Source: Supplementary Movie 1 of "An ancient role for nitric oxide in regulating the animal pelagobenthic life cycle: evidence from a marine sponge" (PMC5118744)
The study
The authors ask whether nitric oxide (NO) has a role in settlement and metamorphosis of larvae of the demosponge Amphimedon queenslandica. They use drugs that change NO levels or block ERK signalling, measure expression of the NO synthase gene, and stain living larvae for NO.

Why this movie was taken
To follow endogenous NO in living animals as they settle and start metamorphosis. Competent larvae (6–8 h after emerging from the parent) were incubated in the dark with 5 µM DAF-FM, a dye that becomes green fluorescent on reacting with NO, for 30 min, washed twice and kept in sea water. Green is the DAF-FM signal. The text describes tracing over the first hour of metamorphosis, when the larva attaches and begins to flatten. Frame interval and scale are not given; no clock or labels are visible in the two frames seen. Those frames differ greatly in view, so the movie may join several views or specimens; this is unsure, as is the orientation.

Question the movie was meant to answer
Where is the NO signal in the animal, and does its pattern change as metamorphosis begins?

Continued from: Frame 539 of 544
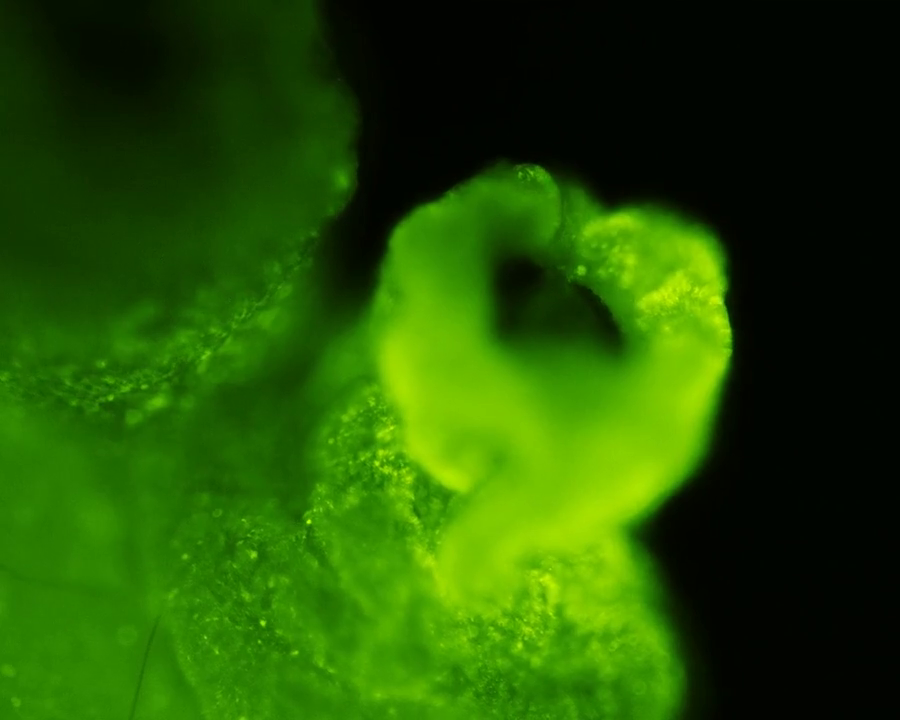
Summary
An *Amphimedon* larva has no neurons or muscle, so settlement must rest on signalling between epithelial and inner cells and on forces those cells make. Only frame numbers give time here. In frames 1–19 one animal, perhaps EDTA-treated, stays folded and still, with DAF-FM puncta along its folds. By frame 27 a different larva, settling naturally, stands on its probable anterior end. It loses about a fifth of its projected length by frame 50 as a long furrow opens up its flank, then regains roughly half of that by about 147, so the first shortening is partly reversible or partly tilt. It changes little to 231. By 283 the pigmented posterior leans over the anchored base and tips toward the viewer, and the outer lip advances steadily until the furrow is a thin cleft at 409. The lip then overlaps the punctate flank. By 539 the posterior shoulder has buckled into a lobe beside a notch, and the pigmented field has narrowed. Actomyosin tension or cell rearrangement probably drives this folding. In other work the larval anterior-posterior axis becomes the basal-apical axis of the postlarva (PMC13713027), so a pigmented pole kept above the base is expected. The larva has not flattened into a disc, so the movie shows early settlement and folding rather than completed metamorphosis.

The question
The movie answers this partly. DAF-FM signal lies in spots and short streaks at the surface, probably in epithelial cells, over a diffuse glow of uncertain depth. The spots are densest on the anterior flank and furrow, but streaks also reach the posterior shoulders by frames 60–95, and show there strongly at 409 and 539. The balance of diffuse signal does change: the smooth tissue below the pigment ring more than doubles in brightness from 27 to 409, then levels off, while the punctate anterior flank hardly changes. The posterior thus goes from about 0.6 to about 1.3 times the flank. Whether NO production moves there is not shown, because the posterior also tips, folds and changes focus. Reacted dye persists, pigment may hide signal, and no NO-scavenger or unstained control appears. Frames 1–19 show another animal, so cannot serve as a "before".

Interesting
First, the posterior brightening is not a general exposure change, since the glowing sheet beside the larva gains under a tenth. It is not unique, however: the tissue spreading beside the base also brightens substantially, and a spotted neighbouring band gains about two-fifths. The rise continues while the body barely deforms (163–231), which favours continued NO reaction, but it stops when the tipping stops (409), which favours tissue depth; I am unsure. Confocal stacks with a reference dye, with and without an NO scavenger or NOS inhibitor, would separate these.

Second, many DAF-FM streaks stand perpendicular to the surface (95, 409), suggesting elongated cells such as flask cells. I am moderately confident of the orientation, but not of the cell type. NOS in situ hybridisation or antibody staining, combined with flask-cell morphology or markers, would test it.

Third, the flanks fold unequally, and one lip slides over the other before any visible flattening. This could mean regional contraction, or passive crumpling over a fixed base. The partial re-lengthening after frame 72 hints at tension that can relax. I am fairly confident of the folding, but not its cause. Side-view imaging with actin labelling and myosin inhibition would test it, and adding NO donors or inhibitors would show whether NO influences it.

